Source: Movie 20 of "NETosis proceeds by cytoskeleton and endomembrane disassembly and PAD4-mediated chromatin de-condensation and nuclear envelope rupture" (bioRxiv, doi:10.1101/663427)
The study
The authors stimulate mouse and human blood neutrophils and human HL-60 cells differentiated into neutrophil-like cells (dHL-60), film them live with fluorescent markers, and test the role of PAD4, an enzyme that converts arginine to citrulline.

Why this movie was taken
It is an add-back experiment. All cells are dHL-60 with the PAD4 gene edited by CRISPR (PAD4 CR; little PAD4 protein left). Columns, left to right: mEmerald alone (mEmerald-C1), mEmerald-PAD4, mEmerald-PAD4-C645A (enzymatically dead), mEmerald-PAD4-K59A/K60A/K61A (nuclear localization signal mutated). Rows: DIC with DNA at the coverslip (Z = 0 µm); DIC with DNA 3 µm higher; mEmerald (green) with DNA at +3 µm. Red is SiR-DNA; green-red overlap looks yellow. Spinning-disk confocal and DIC, every 2 min; printed clock -8 to 232 min. Clock zero is a cell event chosen as reference, not drug addition. Ionomycin (4 µM) is added when its label appears. Scale bar 10 µm.

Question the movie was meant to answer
How do the cell, its nucleus and its DNA behave after ionomycin with each construct, and do the columns differ?

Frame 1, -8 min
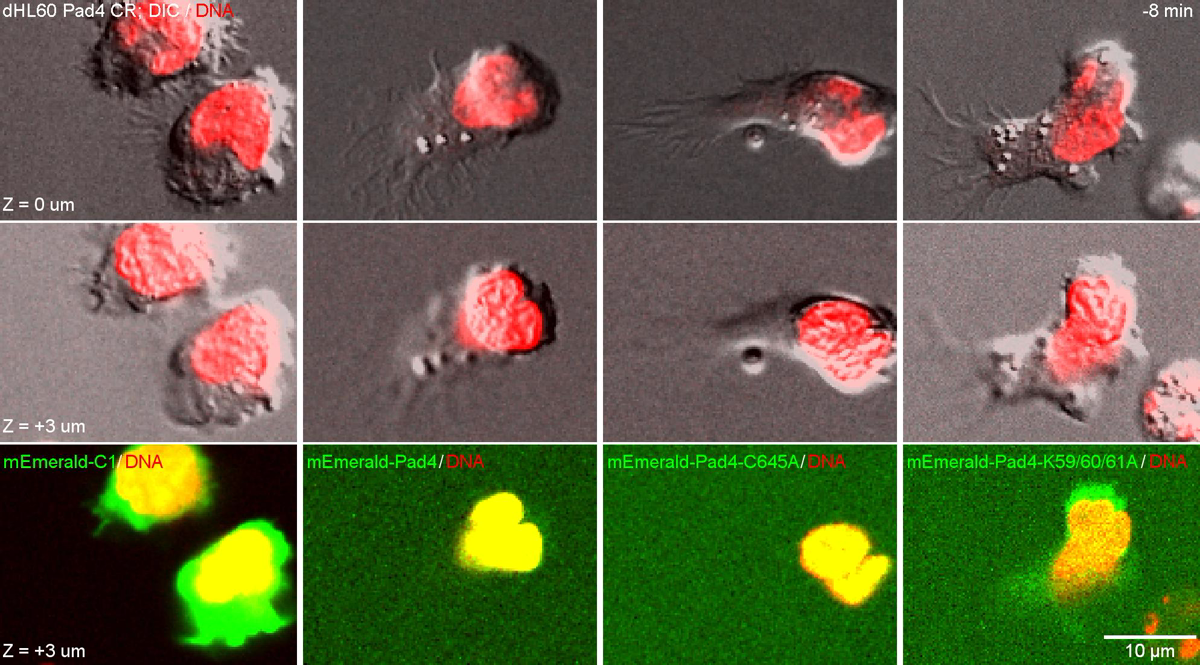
These neutrophil-like cells are intact, attached and mostly polarized, with no ionomycin label yet shown. In the three PAD4 columns, a nucleus-containing body sits ahead of a thin tail with fine adherent fibres, the shape of a crawling or recently crawling leukocyte, though one frame cannot show movement. The mEmerald-only cells are rounder, with ruffled or spiky margins. DNA is confined to compact, often lobed nuclei with textured chromatin.

A neutrophil normally keeps its chromatin condensed behind lamina, nuclear envelope, cytoskeleton and plasma membrane. NETosis must breach all of these. Ionomycin will raise cytosolic calcium, which is known to activate PAD4; PAD4 citrullinates arginines on histones, weakening their grip on DNA. These cells have little PAD4 of their own, so the add-backs ask whether DNA release needs the protein, its catalysis or its nuclear import.

The constructs already differ in location. mEmerald alone fills cytoplasm and nucleus. PAD4 and C645A concentrate over the DNA, so losing catalysis does not prevent nuclear localization. The K59A/K60A/K61A mutant also appears in the cytoplasm, as expected from impaired import; its signal over DNA could be residual nuclear protein or out-of-focus cytoplasm. The noisier backgrounds in the PAD4 columns suggest dimmer expression, so brightness cannot be compared between columns.

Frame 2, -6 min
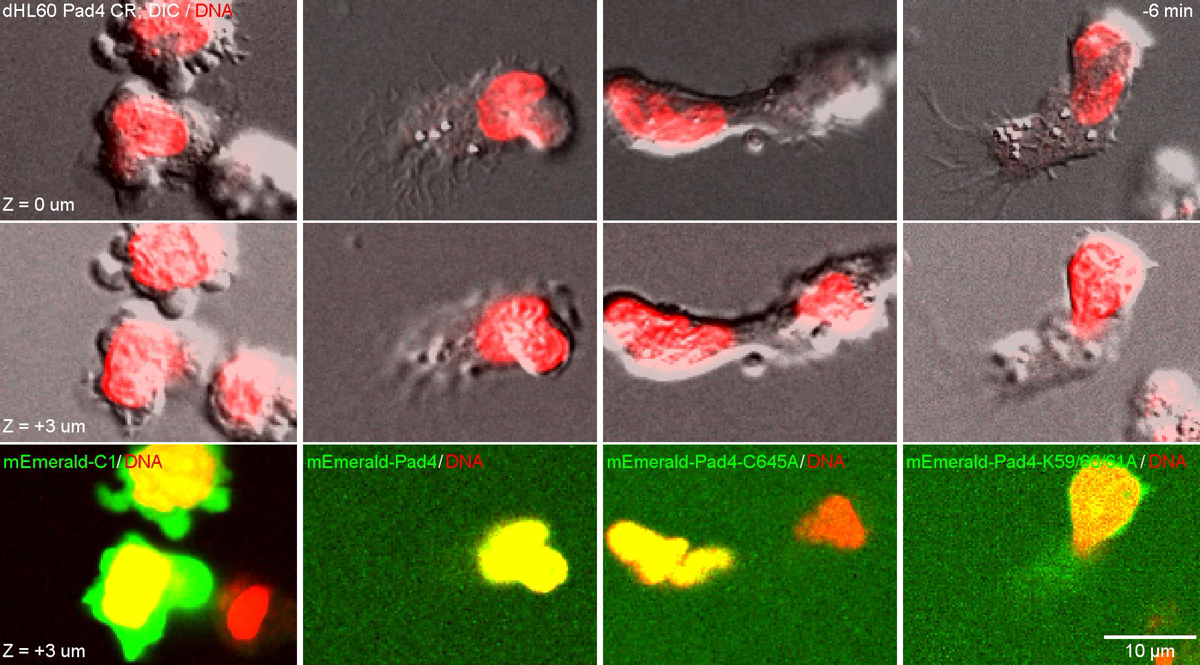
These cells are still unstimulated as far as the label shows, and they are actively remodelling and crawling, so this is baseline leukocyte behaviour. The mEmerald-only cells have pushed out smooth, rounded, DNA-free protrusions filled with cytoplasmic mEmerald. These are probably blebs, where actomyosin pressure drives cytoplasm against weakly attached membrane. Blebbing here therefore cannot be credited to ionomycin.

The C645A cell apparently travelled nearly 20 µm in two minutes, fast but plausible for a neutrophil, and its nucleus stretched into a long, lobed shape. It moved along what I called its tail, so it either reversed or I misread its polarity. A neighbour with less mEmerald over its DNA now occupies the other end.

The PAD4 nucleus bends and the K59A/K60A/K61A nucleus tapers toward its rear, showing how deformable these nuclei are. DNA stays compact in every column. A newly arrived neighbour in the first column lacks detectable mEmerald, so it is probably untransfected.

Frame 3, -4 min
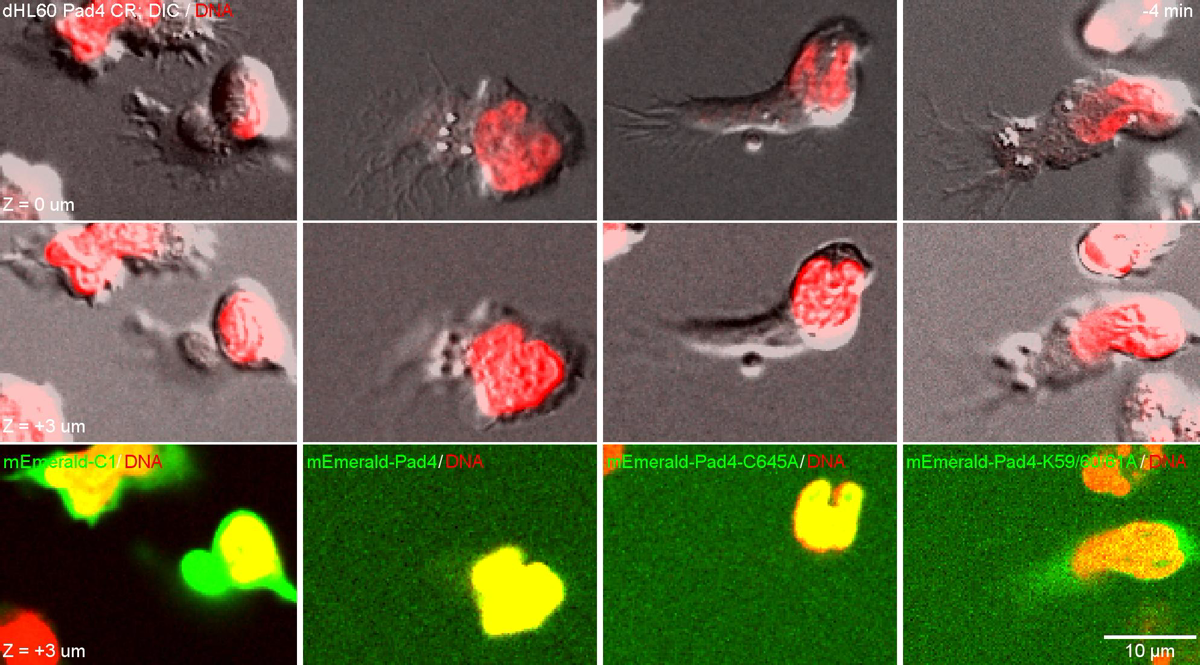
These cells are still crawling and changing shape with no ionomycin label, and their actin-driven movement keeps bending nuclei without releasing DNA. In the mEmerald-only column, the rounded, blebby form has given way to a polarized one: a cell now has a smooth nuclear body, a DNA-free cytoplasmic lobe and a tapering process. That column is therefore motile too, and its earlier rounding was probably transient.

In the C645A column, a cell bright with mEmerald now lies back at the opposite end, trailing a long tail with fine fibres, probably retraction fibres. Either it reversed again or neighbours changed places; with two-minute sampling I cannot follow identity, so my earlier 20 µm trip is uncertain.

The PAD4 nucleus has broadened into a lobed form, the C645A nucleus is deeply notched, and the K59A/K60A/K61A nucleus has elongated and curved. The latter mutant's mEmerald fills cytoplasm behind the nucleus, supporting impaired import. Chromatin remains compact in every column.

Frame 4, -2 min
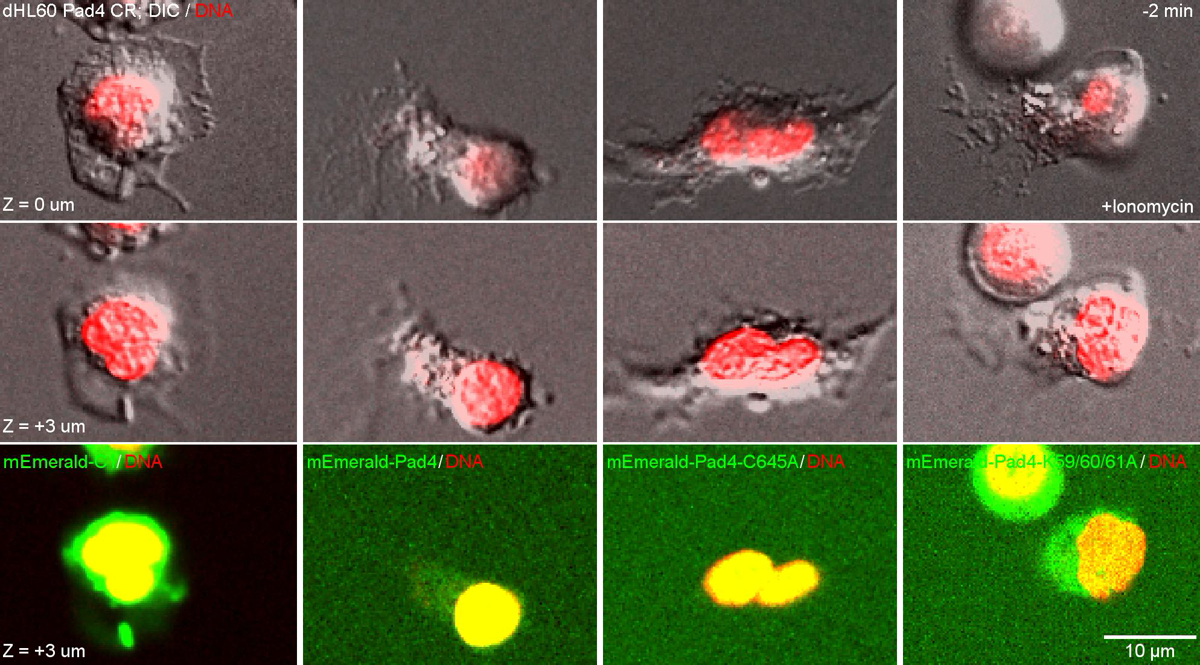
Ionomycin is now on, since its label appears in this frame and presumably applies to all columns, and the cells have abandoned their crawling shapes. Calcium entry is known to act on actin, myosin and adhesions within seconds to minutes, so this is probably an early cytoskeletal response, though earlier frames were restless too.

The PAD4 nucleus has rounded from a lobed form, and the K59A/K60A/K61A nucleus has shortened; both have a smaller DNA footprint at the coverslip than 3 µm higher, so these cell bodies are probably rounding up while coarse, vesicle-like material stays behind. The C645A cell instead has spread wide around a two-lobed nucleus. An mEmerald-only cell, perhaps not the one followed before, sits amid a thin, ruffled skirt.

DNA is still compact everywhere, and mEmerald still fills the control cytoplasm, so there is no sign of membrane rupture. K59A/K60A/K61A now shows clear cytoplasmic signal beside the nucleus, further supporting impaired import.

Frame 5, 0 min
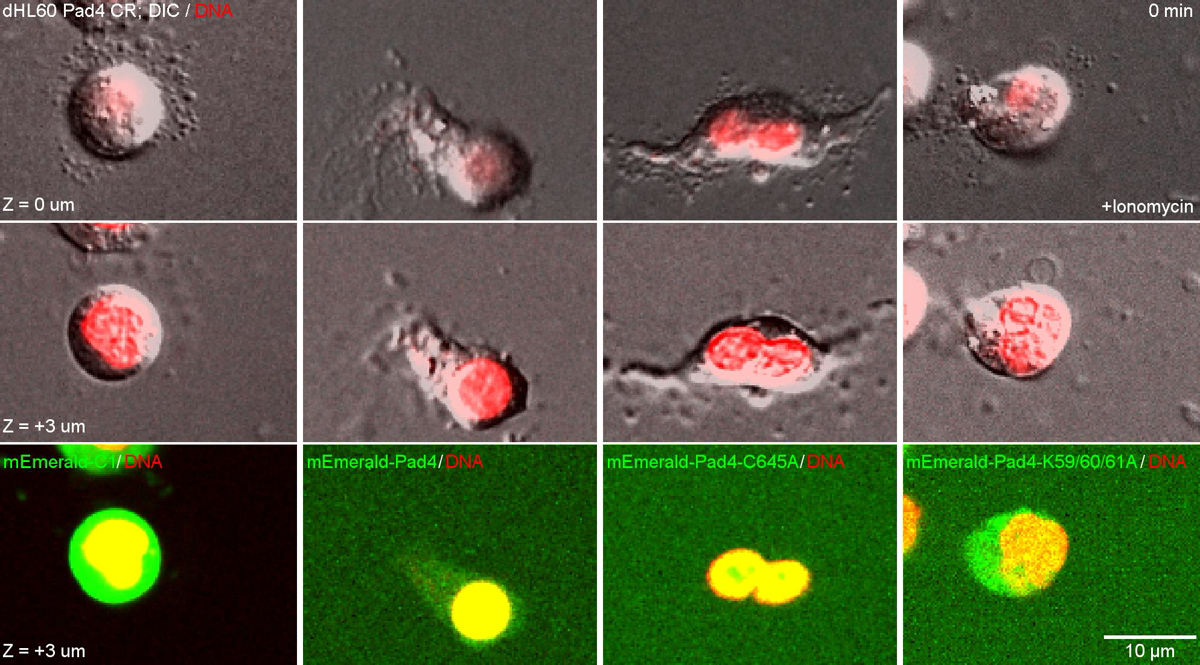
These cells are rounding up and shedding membrane, an early ionomycin response that does not need PAD4 activity. The mEmerald-only cell has lost its ruffled skirt within two minutes and is now a near-sphere ringed at the coverslip by small vesicles. Vesicle-like bodies also lie around the C645A and K59A/K60A/K61A cells, the latter with one larger, DNA-free sphere. The PAD4 cell keeps its tail, with small bodies strewn where its fine fibres lay. Calcium is known to activate actin-severing proteins and loosen membrane from cortex, so cortical actin is probably coming apart and the membrane budding off microvesicles; some bodies could be retraction remnants. Such shedding may be what sets clock zero.

The breakdown is uneven: C645A has drawn in its spread margin but keeps long processes.

DNA stays confined in every column. mEmerald still fills the control cytoplasm, so shedding has not caused gross leakage, and the K59A/K60A/K61A cell still holds cytoplasmic signal beside its nucleus.

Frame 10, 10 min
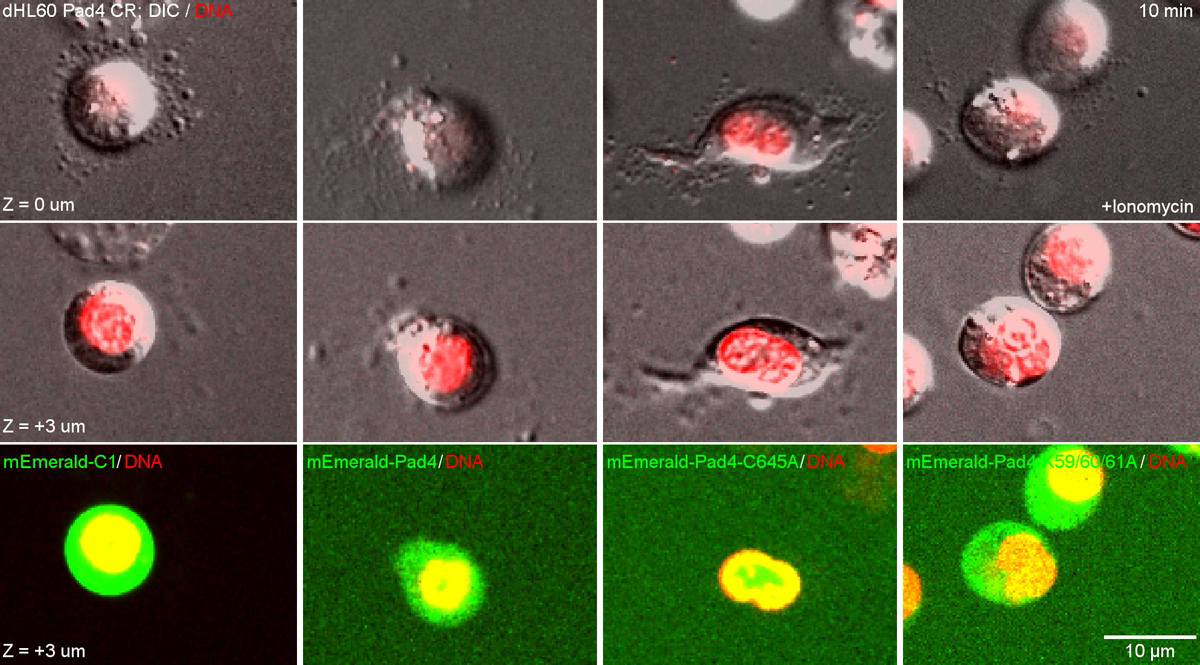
The PAD4 cell is losing strict nuclear confinement of mEmerald-PAD4 while all four followed cells keep their DNA inside. Cytoplasmic PAD4 jumps between 0 and 2 min, with little change in cell outline, and persists as the tail retracts and the body rounds. Some PAD4 has probably left the nucleus through altered transport or a leakier envelope, though a shift in the optical section could contribute. The plasma membrane still holds it. C645A remains nuclear, which hints that catalysis matters, but this is one cell each.

Nuclear rounding does not need PAD4 activity: the mEmerald-only nucleus loses its lobes by 2 min, and the C645A nucleus's notch becomes shallower by 10 min. Its chromatin also withdraws from the middle, leaving a growing DNA-poor core filled with C645A.

An attached mEmerald-only neighbour, cut off by the field edge, loses its mEmerald mostly between 6 and 10 min and spreads into a low-contrast ghost. Membrane failure can therefore come early without restored PAD4.

The K59A/K60A/K61A cell rounds up, retaining cytoplasmic mutant and coarse chromatin, and some shed vesicles still stud the coverslip around it.

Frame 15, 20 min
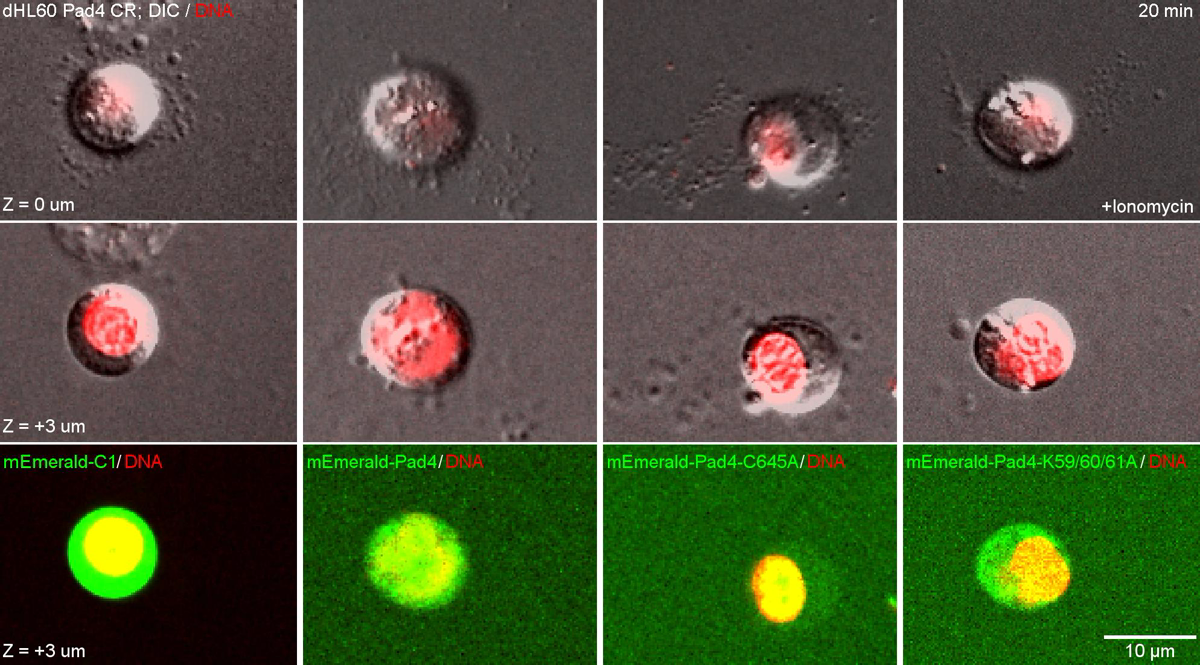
The PAD4 cell is now decondensing its chromatin inside an intact cell, the first clear DNA difference between the columns. Its DNA footprint, about 40 µm² at 10 min, reaches 49 µm² at 14 min and 78 µm² at 20 min, dimming and losing sharp texture as the cell finishes rounding. Histone citrullination probably loosens the chromatin, which then swells; in primary human neutrophils such entropic swelling is thought to drive rupture of the nuclear envelope and plasma membrane [PMC6138659]. As the boundary between nuclear and cytoplasmic PAD4 fades, the envelope may be giving way here too. No DNA escapes, so the plasma membrane still contains it.

The C645A cell retracts its long processes by 18–20 min, so rounding was delayed rather than blocked without catalysis. Its DNA-poor core, clearest at 14–16 min, closes by 20 min as the nuclear footprint shrinks from 55 to 44 µm²: this chromatin rearranges but compacts. Faint cytoplasmic C645A appears, weakening my earlier hint that PAD4 exit needs catalysis.

The mEmerald-only and K59A/K60A/K61A cells barely change: calcium plus cytoplasm-rich PAD4 has not yet opened chromatin.

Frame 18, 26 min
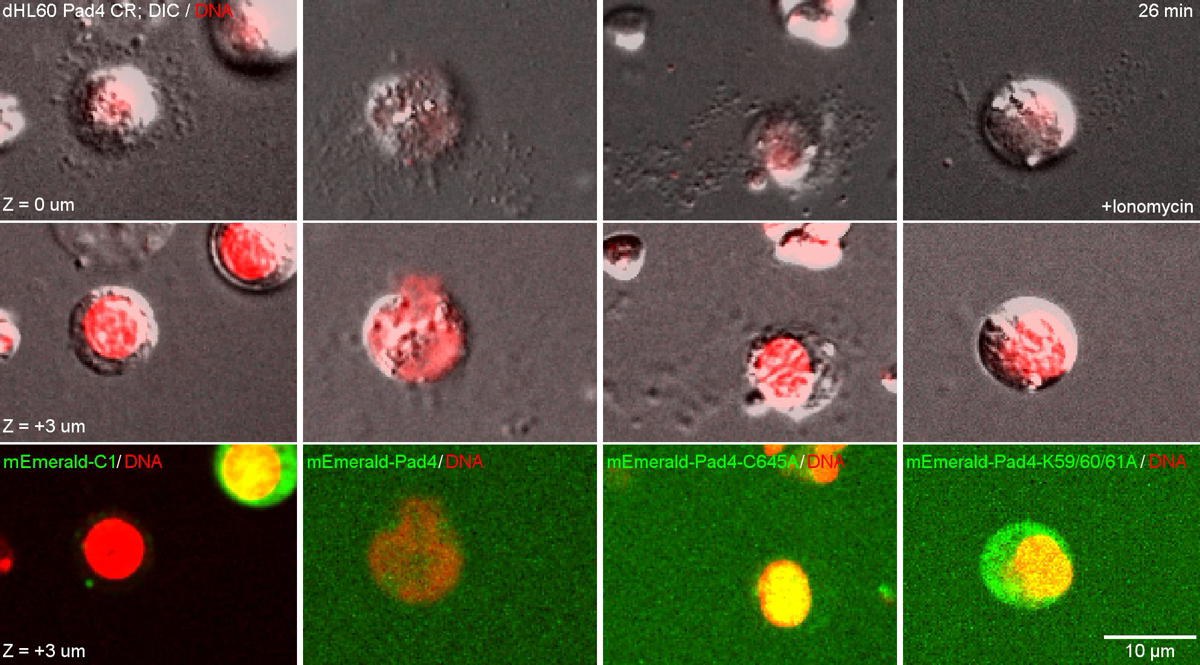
The PAD4 cell has ruptured and released DNA: between 20 and 22 min most mEmerald-PAD4 disappears and a diffuse DNA lobe pushes past the cell's former edge, then changes little through 26 min. Because the chromatin had already decondensed, loss of the plasma membrane barrier probably let swollen DNA escape through a local breach. Most of it still sits over the cell remnant.

Membrane failure itself does not need PAD4 catalysis. The C645A cell loses its smooth outline and faint cytoplasmic signal by 24 min, and the mEmerald-only cell loses its fluorescence between 24 and 26 min, yet both keep compact, rounded nuclei. Free mEmerald is small enough to drain through nuclear pores; C645A stays over the DNA, probably held by the nuclear envelope or chromatin binding. Lysis alone is therefore not sufficient for DNA release here.

The K59A/K60A/K61A cell keeps its cytoplasmic mutant and compact chromatin, so its membrane still holds.

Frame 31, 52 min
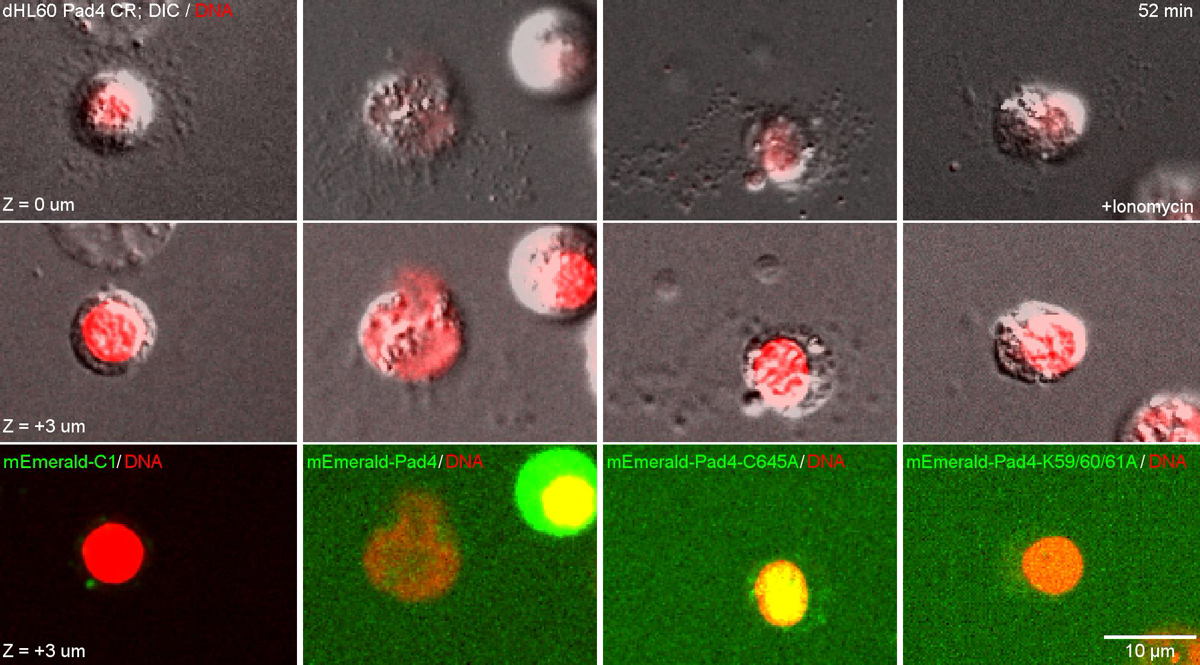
The K59A/K60A/K61A cell is now the last of the four followed cells to lose its membrane barrier. Between 28 and 30 min its cytoplasmic mutant almost disappears and its smooth outline shrinks and roughens, yet its DNA stays in a compact, rounded nucleus. Much of the mutant signal over the DNA goes too, whereas C645A remains bright there after lysis. The NLS mutant is therefore probably poorly retained in the nucleus, or much of that signal came from out-of-focus cytoplasm.

All four cells have now apparently lysed, but only the PAD4 cell has released DNA. After its sudden escape the lobe keeps creeping outward, from about 21 to 26 µm², mostly before 40 min. The initial burst probably came from swollen chromatin expanding through the breach; the slower spread suggests that residual swelling is relaxing.

An intact, rounded neighbour drifting into the PAD4 column holds abundant cytoplasmic and nuclear PAD4 around a compact nucleus. PAD4 expression, even in the cytoplasm, does not guarantee rapid NETosis.

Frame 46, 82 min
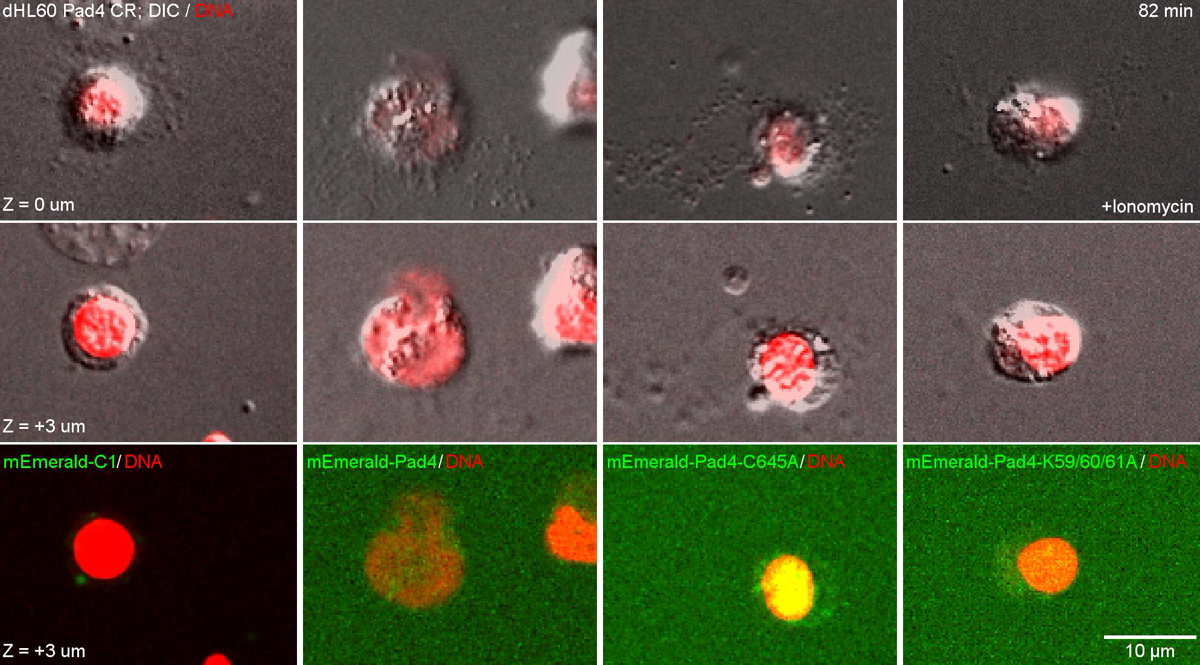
The four followed cells undergo no new rupture, but the PAD4 cell's released chromatin is still loosening. Its lobe spreads slowly, from about 26 to 31 µm², and dims slightly while staying joined to the diffuse mass over the remnant. The total DNA signal hardly changes, so tethered chromatin is probably still relaxing rather than being digested or washed away.

The other three keep compact nuclei long after lysis, so time spent lysed does not open their chromatin; the K59A/K60A/K61A nucleus even shrinks slightly. C645A stays bright over its DNA about an hour after membrane failure, strengthening the case that it is bound there or enclosed by a persistent nuclear envelope.

An intact neighbour in the K59A/K60A/K61A column at 56 min has abundant cytoplasmic mutant, yet several separate nuclear lobes, so nuclear rounding after ionomycin is not universal. Strong mutant signal over those lobes suggests incomplete nuclear exclusion, although overlying cytoplasm could contribute. At 66 min another neighbour there carries a smooth sphere of faint DNA haze beside a small compact piece, perhaps a swollen bleb.

